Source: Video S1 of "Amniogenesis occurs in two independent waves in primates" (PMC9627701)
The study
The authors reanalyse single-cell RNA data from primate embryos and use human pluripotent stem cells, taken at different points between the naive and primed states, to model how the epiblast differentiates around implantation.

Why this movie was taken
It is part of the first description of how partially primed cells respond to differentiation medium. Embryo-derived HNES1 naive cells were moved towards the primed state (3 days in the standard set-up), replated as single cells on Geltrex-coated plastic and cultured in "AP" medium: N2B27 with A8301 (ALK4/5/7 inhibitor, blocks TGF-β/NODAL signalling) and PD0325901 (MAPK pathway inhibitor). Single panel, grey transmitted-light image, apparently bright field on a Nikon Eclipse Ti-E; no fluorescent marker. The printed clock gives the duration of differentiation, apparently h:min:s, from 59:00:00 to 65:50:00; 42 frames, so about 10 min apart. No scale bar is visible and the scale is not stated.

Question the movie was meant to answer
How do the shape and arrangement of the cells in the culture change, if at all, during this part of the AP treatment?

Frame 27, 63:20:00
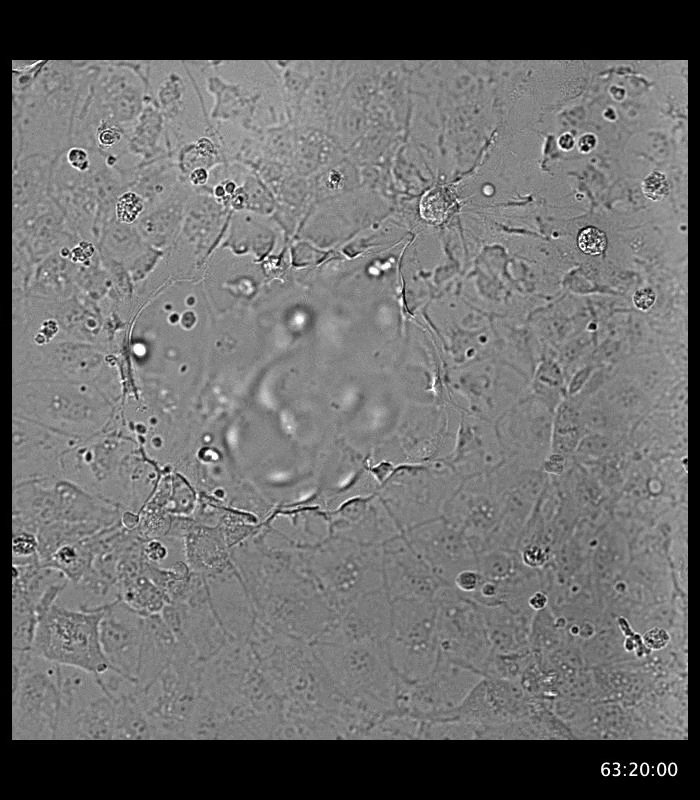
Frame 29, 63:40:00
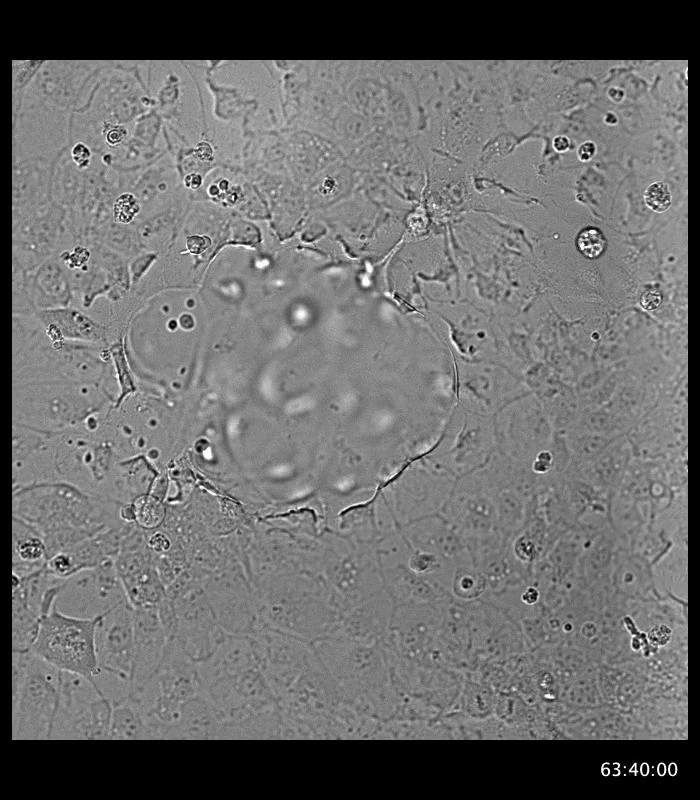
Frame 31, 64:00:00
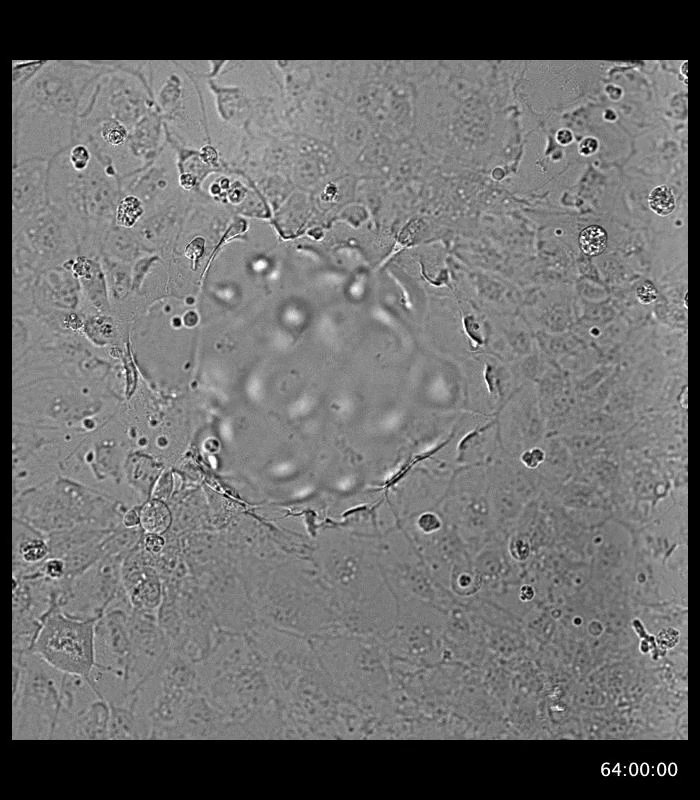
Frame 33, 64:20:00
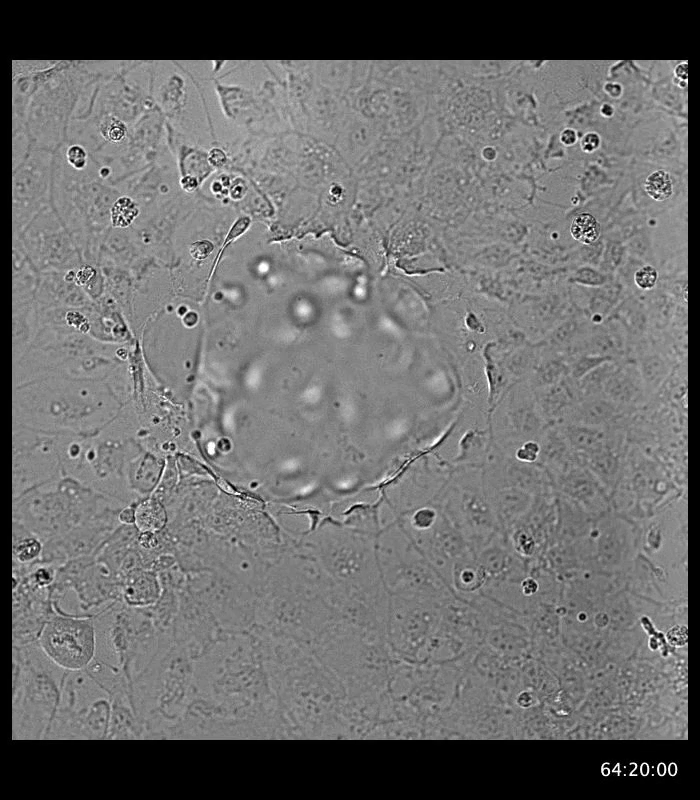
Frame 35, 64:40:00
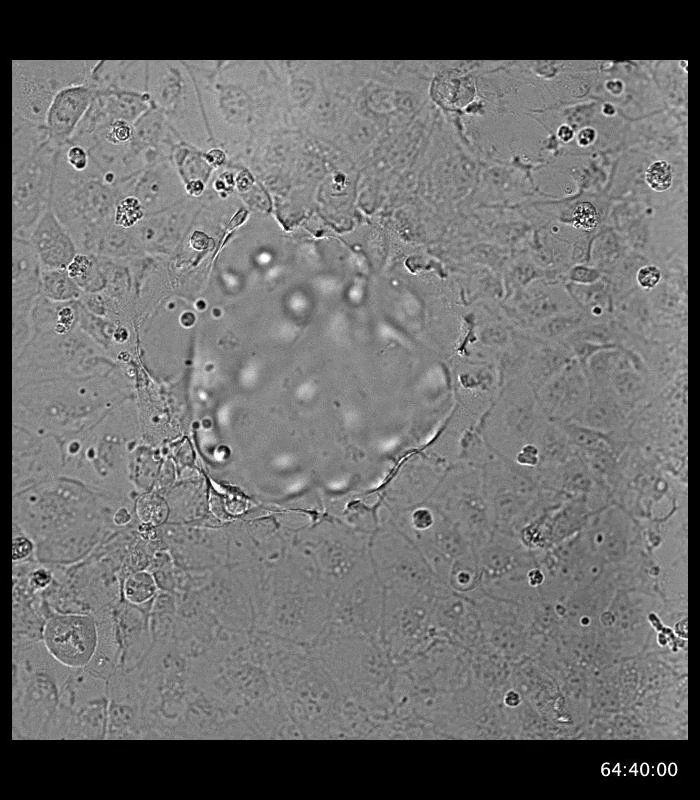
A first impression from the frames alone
Prolonged mitosis resolves into three chromosome masses and three cells. Frames: dark condensed clumps at 63:20, a bent then branched figure to 64:40, three masses around a clear centre at 64:50, three rounded cells at 65:00 that flatten by 65:10. Established: tripolar mitosis commonly follows extra centrosomes or doubled genomes and can produce unequal chromosome sets. Inference: large size suggests a polyploid cell, whose daughters re-enter the sheet, so ploidy may be mixed in this differentiating culture. It is one event and ploidy was not measured.

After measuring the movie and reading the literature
One giant cell divides into three
In a human stem-cell culture turning into amnion-like tissue, one unusually large cell (a single event) spends about an hour and a half in division, pulls its chromosomes three ways and splits into three cells that settle back into the sheet, while three other divisions that could be followed in the same film each made two cells in about 30 minutes or less.

The first reader's observation holds, as one event. A large flat cell at lower left, with a single nucleus 2.3-3.7 times the projected area of seven neighbour fits, sits quietly for four hours. At about 63:10-63:20 it draws in and its chromosomes condense. They form a bent plate, then a Y, and at 64:50 three masses surround a clear centre inside one unbroken outline. Ten minutes later three rounded cells stand in the same footprint; they flatten and remain recognisable for about 40 minutes.

The same movie supplies controls. Three divisions could be followed from a straight plate to two sets, taking about 30 minutes or less; the large cell takes 90-100. At one threshold its plate covers 121-147 pixels against 75-86 in four ordinary plates, and its three separated sets (54, 56, 74) are each at least as large as ordinary sets (33-51). One outline, one earlier nucleus and one connected figure argue against two overlapping cells or a chance neighbour, and focus and drift were steady.

Tests that would settle the cause - DNA content, centrosomes, karyotype of the daughters, and untreated cells filmed the same way - cannot be run here. What is seen is a tripolar division. A roughly tetraploid mother is an inference, weakened because the chromatin ratio falls to 1.2-1.5 at another setting and bright-field darkness is not DNA. Unequal chromosome shares are not established: the daughters differ in outline, but the order of the chromatin masses reverses with threshold. How the cell became large, and whether the medium matters, is untested. No second example was found, and the three other movies opened cannot show single divisions.

The paper uses this video only for sphere formation. Its searched text and supplement, Figure 2 and Figures S2-S4 do not deal with mitosis or ploidy. The phenomenon is known: the nearest paper reports multipolar divisions in routine human pluripotent cultures and in cells made tetraploid (PMC6411485); others show it in tetraploid cells (PMC3208627) and human embryos (PMC5575028). A sister naive line began partly tetraploid, whereas this line was reported 46XY (PMC4834040).

Verdict: a clear single example of a known abnormal division, in amnion-directed cells where my searches found no earlier film. Its use is as a caution to check ploidy in this model.

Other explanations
1. Two overlapping dividing cells (~2%): against - one closed outline frames 27-36, one nucleus for 4 h before, one connected figure, three not four daughters.
2. Bipolar division plus an unrelated neighbour (~2%): against - three masses lie inside the mother in frame 36 and each lies where a daughter appears in frame 37.
3. Tripolar division of a diploid cell, e.g. pole splitting during a long mitosis (~25%): for - plate is bent before it becomes a Y, and the chromatin ratio can be as low as 1.2-1.5. Against - giant nucleus hours earlier, three sets of bipolar size or larger.
4. Two poles sharing one daughter, i.e. a four-pole spindle with incomplete cleavage (~10%): for - lower mass is W-shaped with a fragment and its daughter is the largest. A variant of the main explanation.
5. Re-fusion of daughters after 65:50: cannot be excluded, the movie ends.
6. Phototoxicity: cannot be excluded; 3 bipolar divisions in the same field are brisk and the nucleus was already giant.

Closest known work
Nearest: PMC6411485 (opened). Human pluripotent cells: ~30% abnormal divisions among 73 filmed, mostly lagging chromosomes and bridges; multipolar divisions seen in routine culture; cells made tetraploid with an Aurora B inhibitor divide multipolarly and fall towards near-diploid content; differentiated cells survive mitotic arrest longer. Same: phenomenon and cell type. Differs: primed lines, undifferentiated or drug-treated.
PMC3208627 (opened): live tripolar mitosis of tetraploid cells, more frequent without p53, less with ROCK inhibition. Same kind, other cells.
PMC4834040 (opened): HNES1 consistently 46XY; sister line HNES2 at first mixed diploid and tetraploid. No divisions filmed.
PMC5575028 (opened): tripolar mitosis in human embryos partitions the genome; cites multipolar spindles in blastocyst trophectoderm.
PMC5511046 (opened; search words did not match, so not used). Abstract only: PMC10185344, PMC5355243, PMC13325660.
Left as new: only one clearly filmed instance, with complete three-way cytokinesis, in amnion-directed human cells.

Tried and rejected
Second tripolar division: three rounded groups enlarged. (625,395) frames 13-16 is bipolar; (545,650) frames 25-26 has one straight plate with unclear outcome; (610,270) frames 20-25 shows no plate. (500,700) frames 27-31 is bipolar; plate at (115,622) frame 41 has no seen outcome. So no repeat was found.
Binucleate mother: looked for, only one nucleus seen.
A second giant nucleus at (480,160): not convincing when enlarged, so nothing is claimed about how common giant cells are. First ellipses for neighbour nuclei missed their targets and were redone; one of the 7 is cut by the frame edge.
Unequal chromosome masses: depends on threshold (74 v 54, 56 at 18; 39 v 43, 45 at 24), so dropped as a finding.
Clean doubling of chromatin: direction holds at all thresholds tried on anaphase totals, size of ratio does not.

